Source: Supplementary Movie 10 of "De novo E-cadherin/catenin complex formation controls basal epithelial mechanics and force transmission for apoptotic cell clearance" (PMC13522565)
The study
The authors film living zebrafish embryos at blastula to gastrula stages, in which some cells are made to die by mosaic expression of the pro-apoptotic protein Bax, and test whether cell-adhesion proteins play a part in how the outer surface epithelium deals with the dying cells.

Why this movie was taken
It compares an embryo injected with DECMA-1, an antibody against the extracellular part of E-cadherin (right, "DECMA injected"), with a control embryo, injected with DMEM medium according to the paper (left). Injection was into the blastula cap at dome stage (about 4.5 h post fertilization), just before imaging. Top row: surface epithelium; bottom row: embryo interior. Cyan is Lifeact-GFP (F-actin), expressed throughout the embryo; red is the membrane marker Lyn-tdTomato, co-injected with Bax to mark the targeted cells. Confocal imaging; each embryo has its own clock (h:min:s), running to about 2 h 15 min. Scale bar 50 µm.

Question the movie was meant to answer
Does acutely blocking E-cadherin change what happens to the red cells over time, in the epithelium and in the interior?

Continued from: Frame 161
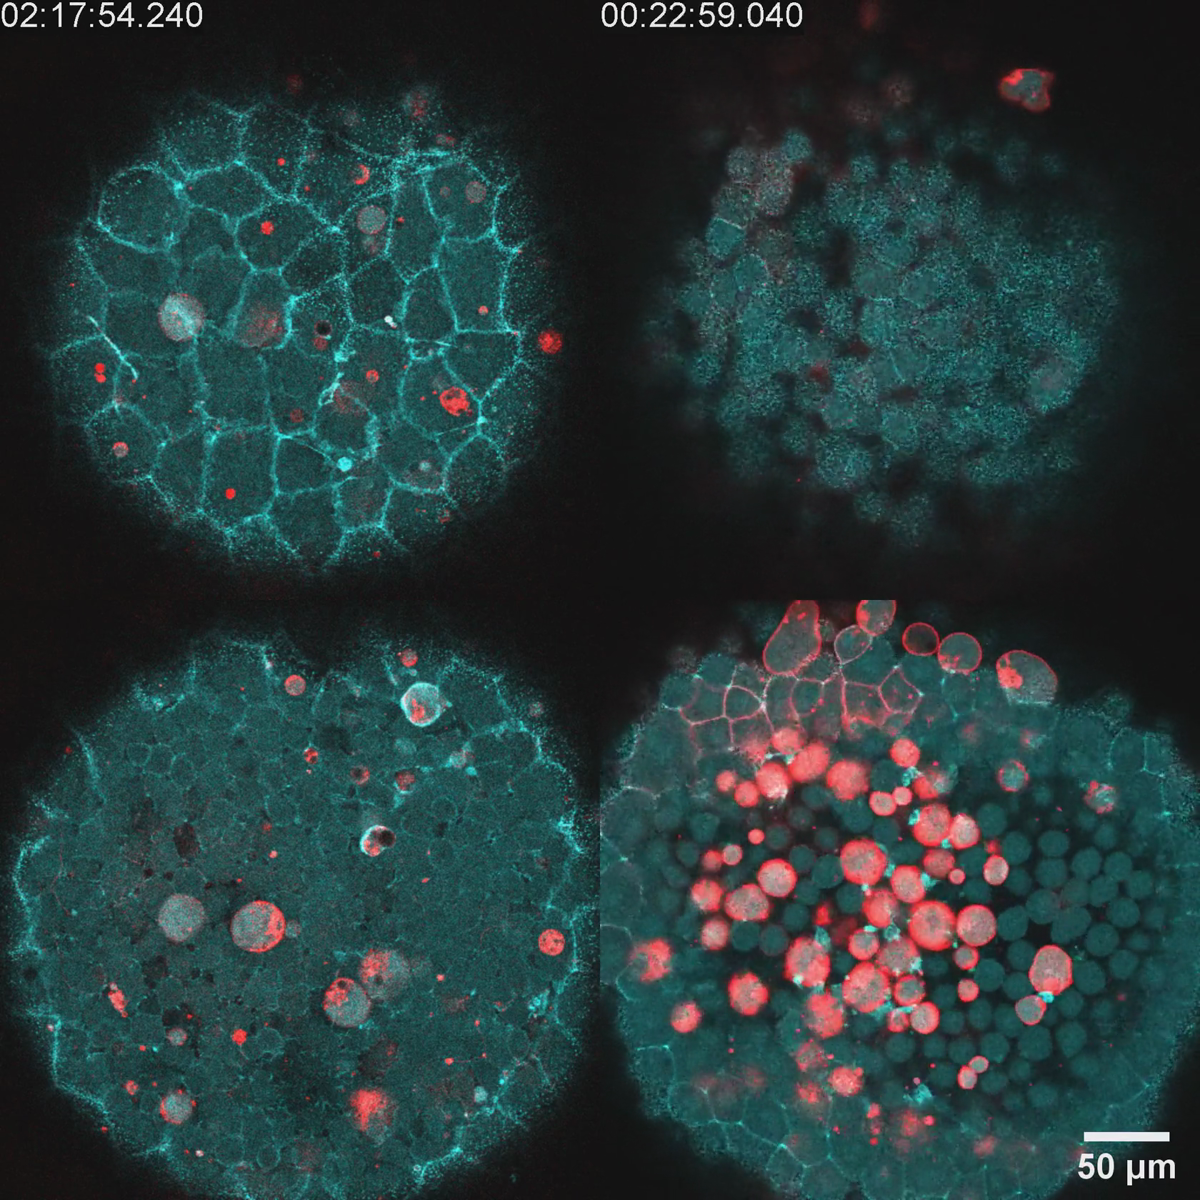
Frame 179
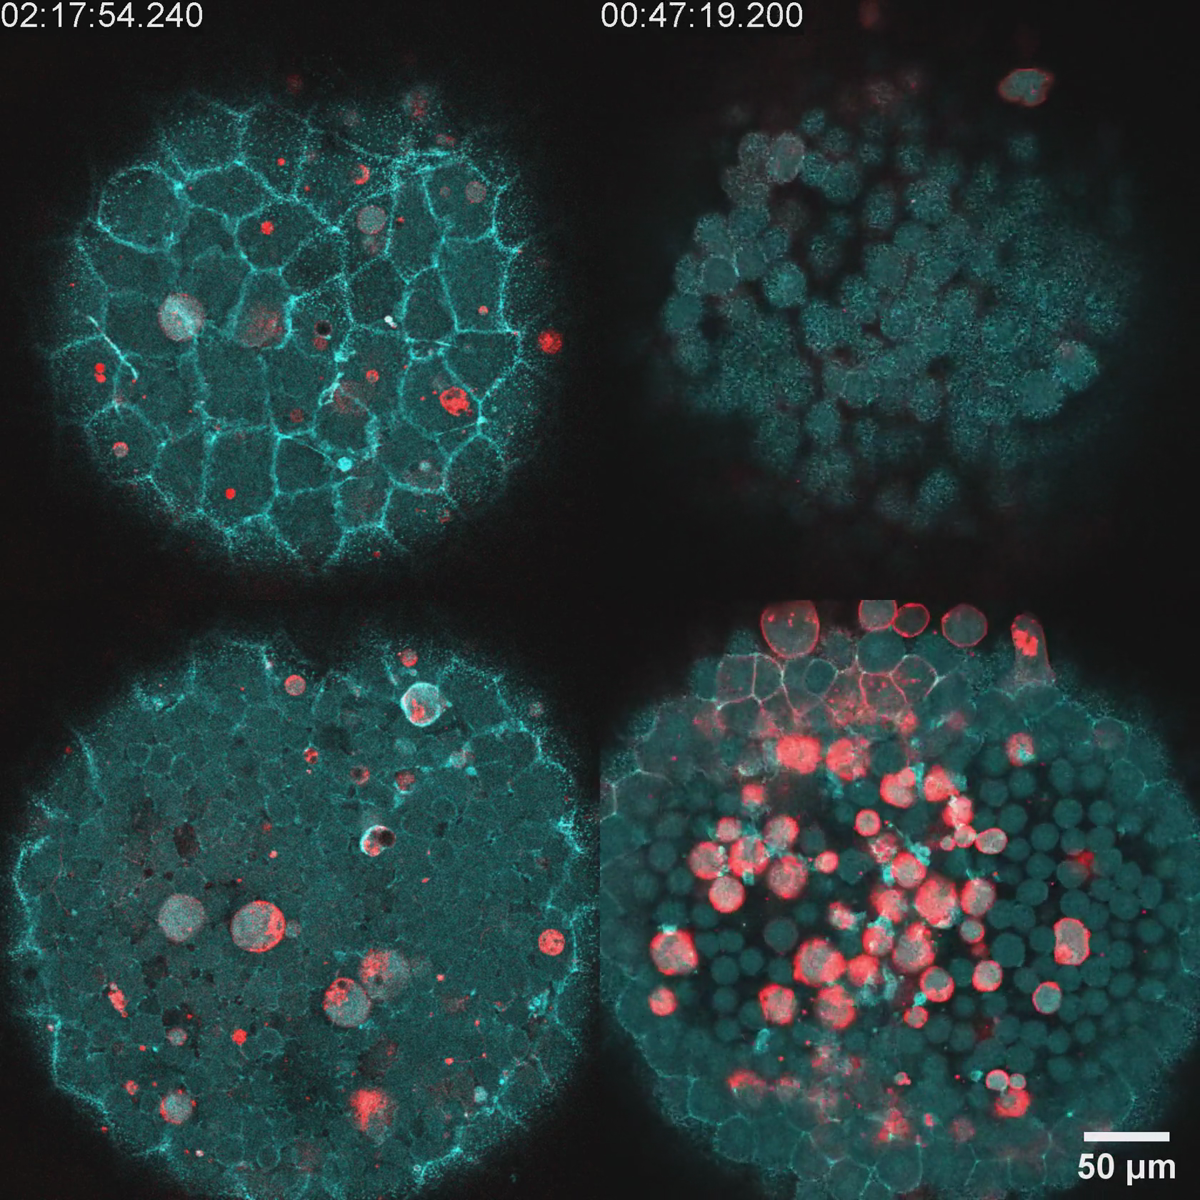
The DECMA-1 embryo keeps making actin-rich structures among its dying cells, but these produce little lasting rearrangement. Between about 27 and 43 minutes, Lifeact-rich patches and thin processes repeatedly appear, move and vanish between the Lyn-bright bodies. The bodies shift and some regroup, yet most remain separate spheres, some with ragged edges, and no clear cup encloses one. The control had gathered its bodies into lobed, joined clusters within a comparable time, so protrusions that cannot grip would fit. Equally, the bodies may no longer adhere to one another, and we cannot tell which cells own the actin. Their number does not fall obviously.

Surface cells round into separate domes as clefts widen progressively, favouring weakened cell contacts over a plane shift alone. Junctions at the margin nevertheless persist. Lyn puncta accumulate in cells there, but those cells carry Lyn themselves, so this could be their own endocytosis rather than uptake. Outside, one bulging body narrows around its condensed Lyn patch, consistent with continued degeneration after extrusion.

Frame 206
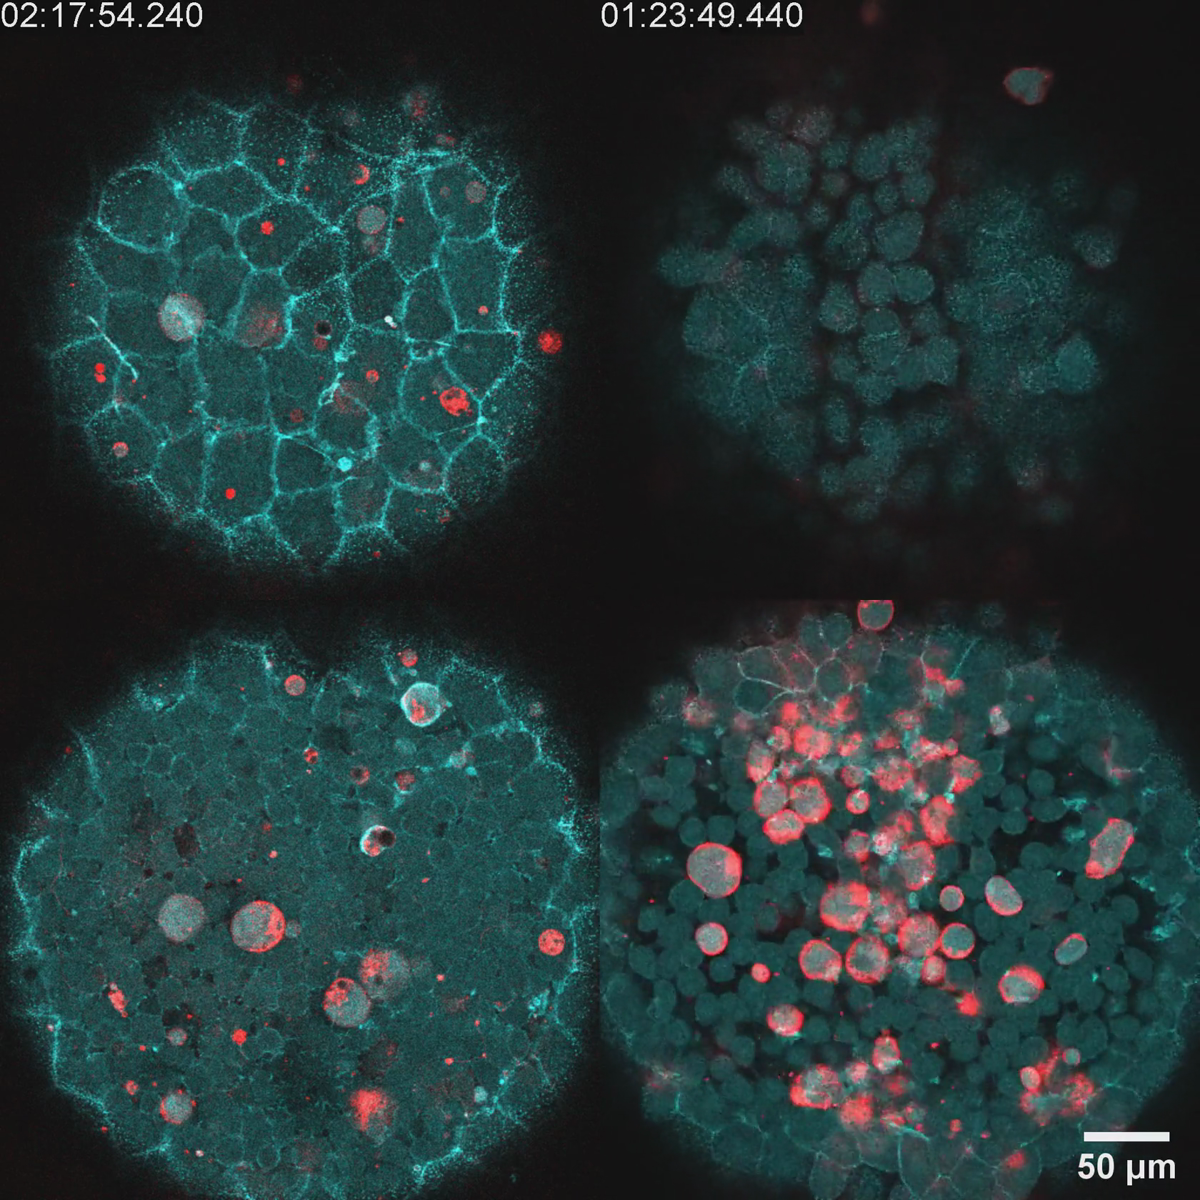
The DECMA-1 embryo still does not clear its dying cells. At 84 minutes many Lyn-bright bodies remain, mostly separate and rounded, crowded in a band running inward from the Lyn-positive margin. Lifeact-rich patches keep shifting between them and stay about as abundant as before, with no clear cup around a body and no phagosome-like body in surface cells. This fits protrusions that keep forming but fail to hold their targets, though dying neighbours could also shed the actin. Some isolated bodies away from the band become larger, smooth ovals, which could be swelling corpses or surviving targeted cells.

From about 66 minutes the deep cells turn from spheres into irregular shapes with more contacts, but gaps persist. The block may be partly wearing off, or gastrula-stage motility may be starting without full adhesion. Most cells bulging outside the margin leave view, shed or out of plane.

The surface remains broken into domes through its middle, with actin-lined junctions appearing on either side. The domes measure about 18 µm across, against about 13 µm for unlabelled deep cells, and carry the dense apical actin speckle that deep cells lack. They are therefore probably epithelial cells that have rounded away from one another, although a plane cutting only their tops would exaggerate the gaps.

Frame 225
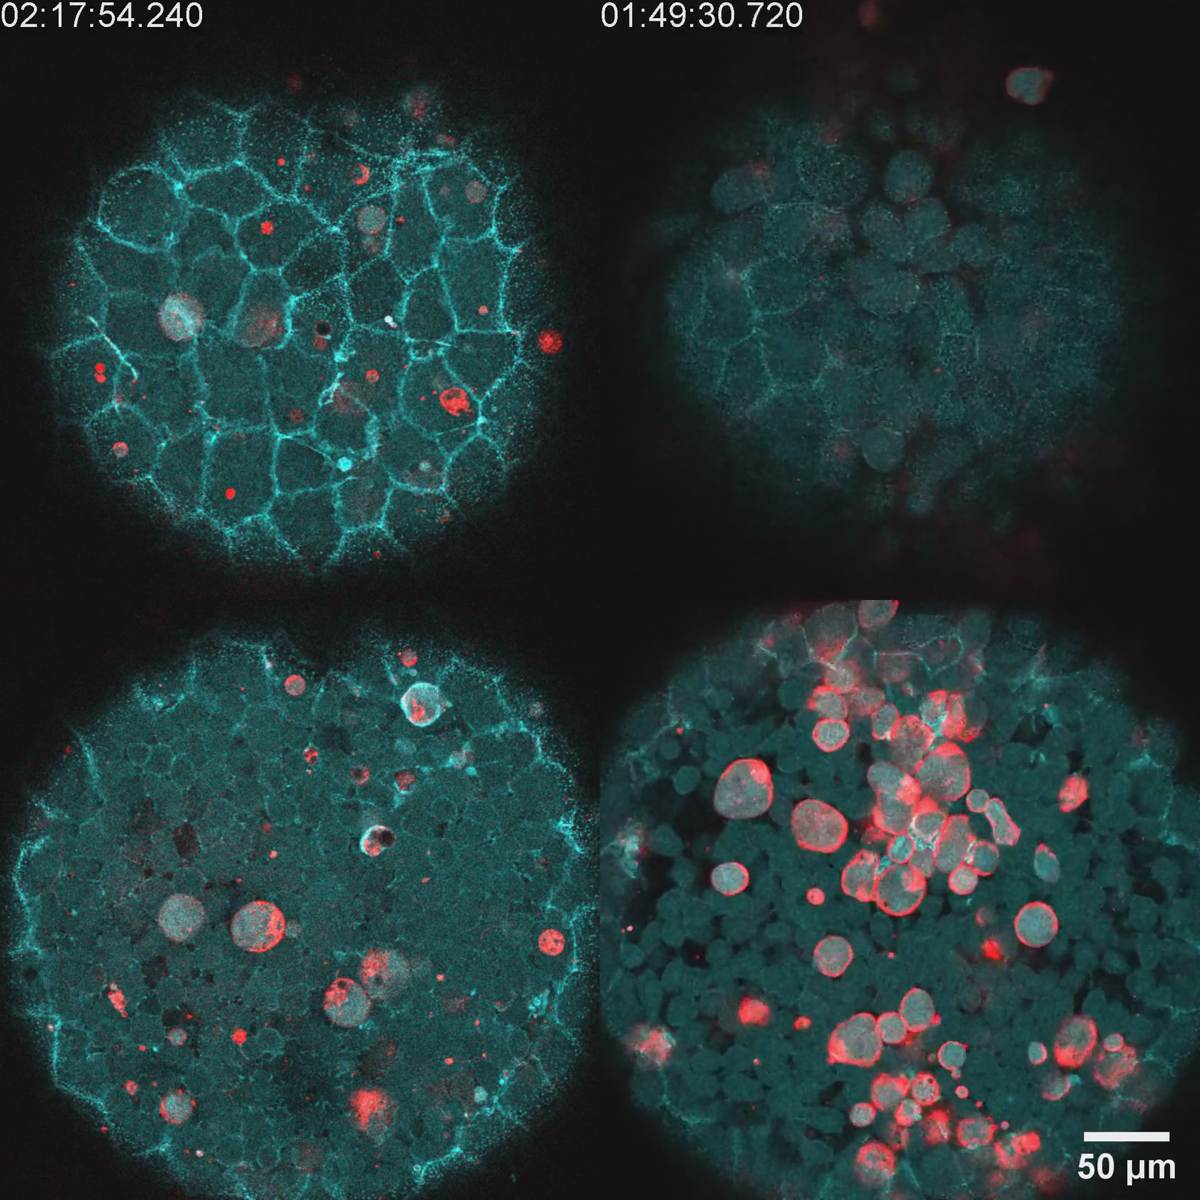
The DECMA-1 embryo's healthy deep cells regain contact, yet its targeted cells still are not cleared. Between 84 and 110 minutes the unlabelled cells become angular and the gaps between them shrink by about half, least toward the flanks, so the antibody block is probably fading or gastrula motility is packing them.

Lyn-positive bodies change differently. Small, ragged fragments near the margin thin out, through breakdown, drift out of plane or unseen uptake, while the remaining bodies become larger and smoother, with thin Lyn rims. Uncleared corpses can swell as their membranes fail, but surviving targeted cells rounding up or entering the plane would look alike. From about 96 minutes the central bodies press together around Lifeact-rich material that ends as strands along their contacts, suggesting partly restored adhesion or a trapped protrusion; no cup encloses them.

The surface recovers over the same period. Neighbouring domes press together, some sharing flat Lifeact-rich borders, the clefts close, and broad polygonal junctions emerge, first on one flank and then toward the middle. This parallels the deep cells and fits epithelial cells re-adhering, though a shift of plane down to their junctions would add to it. Phagosome-like Lyn bodies are still lacking, so the epithelium regains cohesion before any clear uptake.

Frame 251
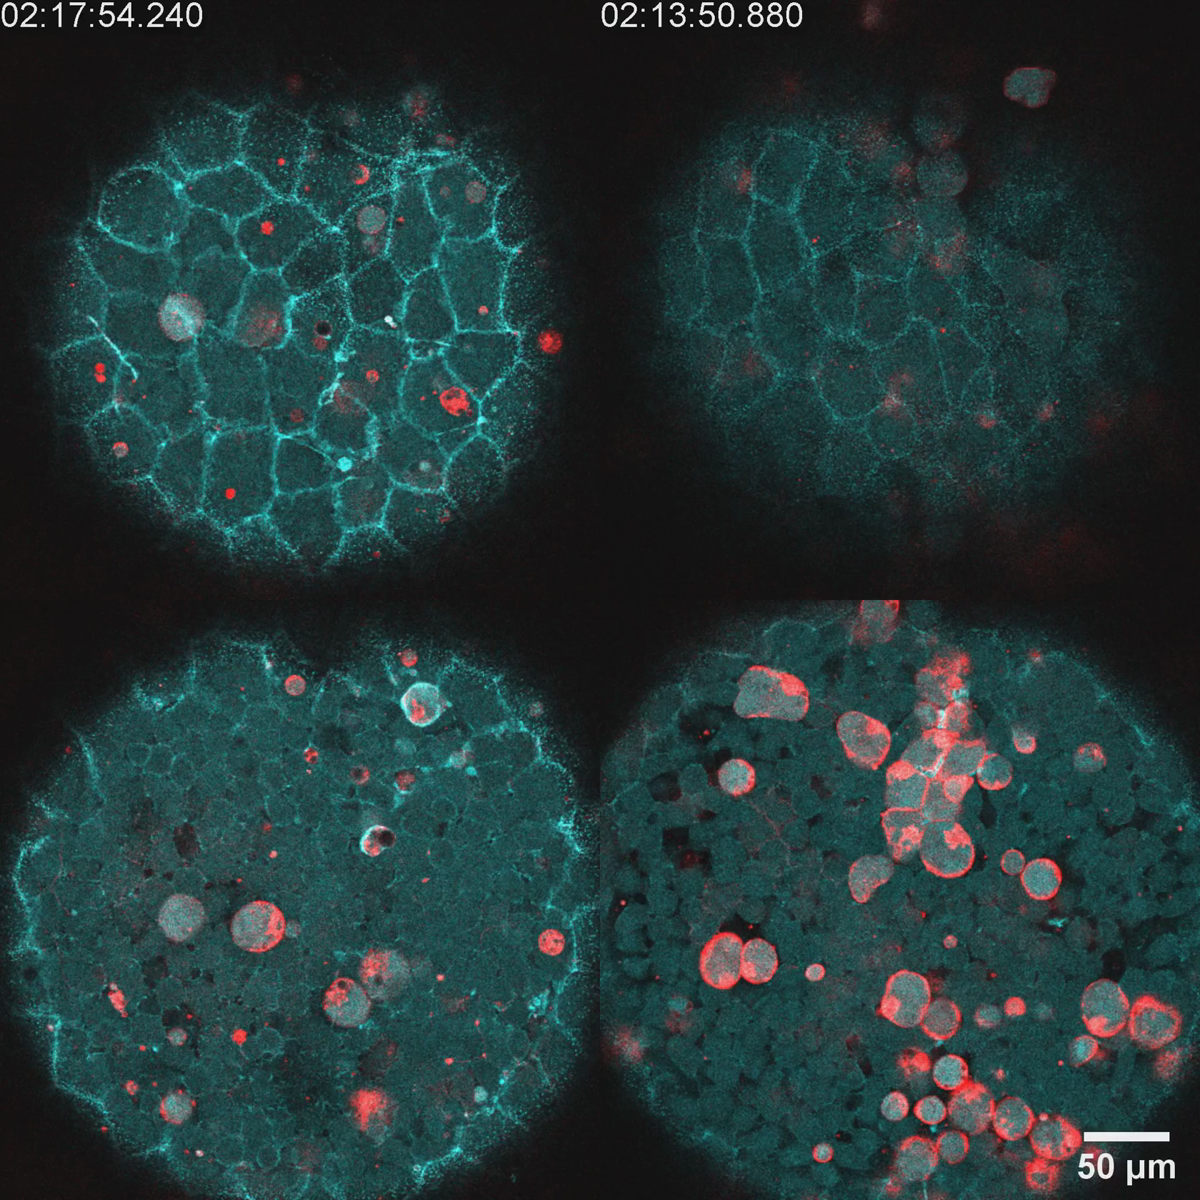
The DECMA-1 embryo ends with a largely restored epithelium and close-packed deep cells, but many large targeted cells remain in its interior. By about 120 minutes polygonal junctions span most of the surface in focus, with a few rounded cells left at its edge, so cohesion returns while clearance still lags. Late in the interval hazy Lyn patches, some rich in Lifeact, appear at the corners and borders of surface cells, alongside a few small Lyn puncta. They resemble the patches the control epithelium showed at about 57 to 90 minutes, so uptake may only now be starting; bodies pressed up from beneath would look the same, and this dimmer view could hide phagosomes.

The central targeted cells draw into a compact cluster with flat shared borders, trailing a Lifeact-rich strand toward the margin. Nearby isolated ones go from smooth ovals to angular shapes. This weakens my swollen-corpse reading: some may be live cells regaining adhesion, or bodies squeezed by packing neighbours. Others stay spherical, and some small debris disappears.

The control ended with fewer, scattered bodies and phagosome-like Lyn inside surface cells. The contrast fits E-cadherin helping protrusions grip their targets, but starting loads differed, and one embryo per condition cannot separate that from general loss of tissue cohesion.

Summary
The early zebrafish epithelium is a thin sheet sealed by actin-lined junctions over motile deep cells. In other work it clears dying cells with phagocytic cups and arm-like protrusions. In the control, Lyn-bright targeted cells, probably dying, gathered among Lifeact-rich patches by about 13 min and became joined, lobed bodies by 57 min. They separated around 93 min, many with sharp actin rims, and ended at 138 min as fewer, scattered bodies, many of them smooth spheres. In the epithelium, Lyn-rich bodies capped by Lifeact appeared at cell corners from about 85 min, and compact bodies resembling phagosomes lay within cells, although no single cup was followed through closure. The sheet stayed sealed and the deep cells packed tightly.

In the DECMA-1 embryo, deep cells stayed rounded and separated for about an hour, and surface cells rounded apart into domes. Actin-rich patches and thin processes kept forming between targeted bodies, which mostly remained separate spheres. Between about 84 and 134 min, deep cells packed together and the surface regained polygonal junctions, yet many large targeted cells remained, some clustered with flat shared borders.

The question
Partly. DECMA-1 injection went with a different fate for the targeted cells. In the interior, control bodies cluster and deform (57 min) and are few by 138 min, whereas DECMA-1 bodies stay mostly round (23 min), numerous (84 min) and large (134 min). The area of bright Lyn signal in the interior plane falls by roughly 80% in the control and 40% in the DECMA-1 embryo, though movement out of plane and bleaching contribute. In the epithelium, phagosome-like Lyn bodies are clear in the final control frame but sparse and hazy in the final DECMA-1 frame, where Lyn and Lifeact-rich patches appear only after about 110 min. This fits E-cadherin helping protrusions grip dying cells, with uptake delayed or reduced. The movie cannot show the mechanism: it has one embryo per condition, the DECMA-1 embryo started with more targeted cells, its surface plane often grazed the cell tops, and cohesion was disturbed in the deep cells and probably in the epithelium itself.

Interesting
First, control bodies pass through a joined, lobed stage before separating (57 to 93 min). Epithelial protrusions may squeeze them, or they may adhere and contract themselves. The shape change is clear, its cause uncertain. Lifeact expressed only in the epithelium, plus a caspase reporter, would show whose actin it is and whether the cells are dying.

Second, DECMA-1 deep cells and surface cells regain contact after about 84 min without matching clearance. Control deep cells also show gaps (about 7% of the interior at 27 min), but close them to about 1% by 84 min, when the DECMA-1 gaps still cover about 10%. The antibody may fade, with uptake needing stronger adhesion or more time, or some remaining targeted cells may be alive. Confidence is moderate for the lag, low for the cause. Labelled antibody, longer imaging and a death marker would separate these.

Third, a Lyn-positive marginal cell in the DECMA-1 embryo shrinks over about 10 min and emerges as a rounded body while neighbouring junctions stay continuous (by 23 min), so extrusion may tolerate a block that impairs uptake. Confidence is moderate that it was extruded, low for the comparison, from one example. Counting extrusion and uptake in the same embryos across antibody doses would test it.

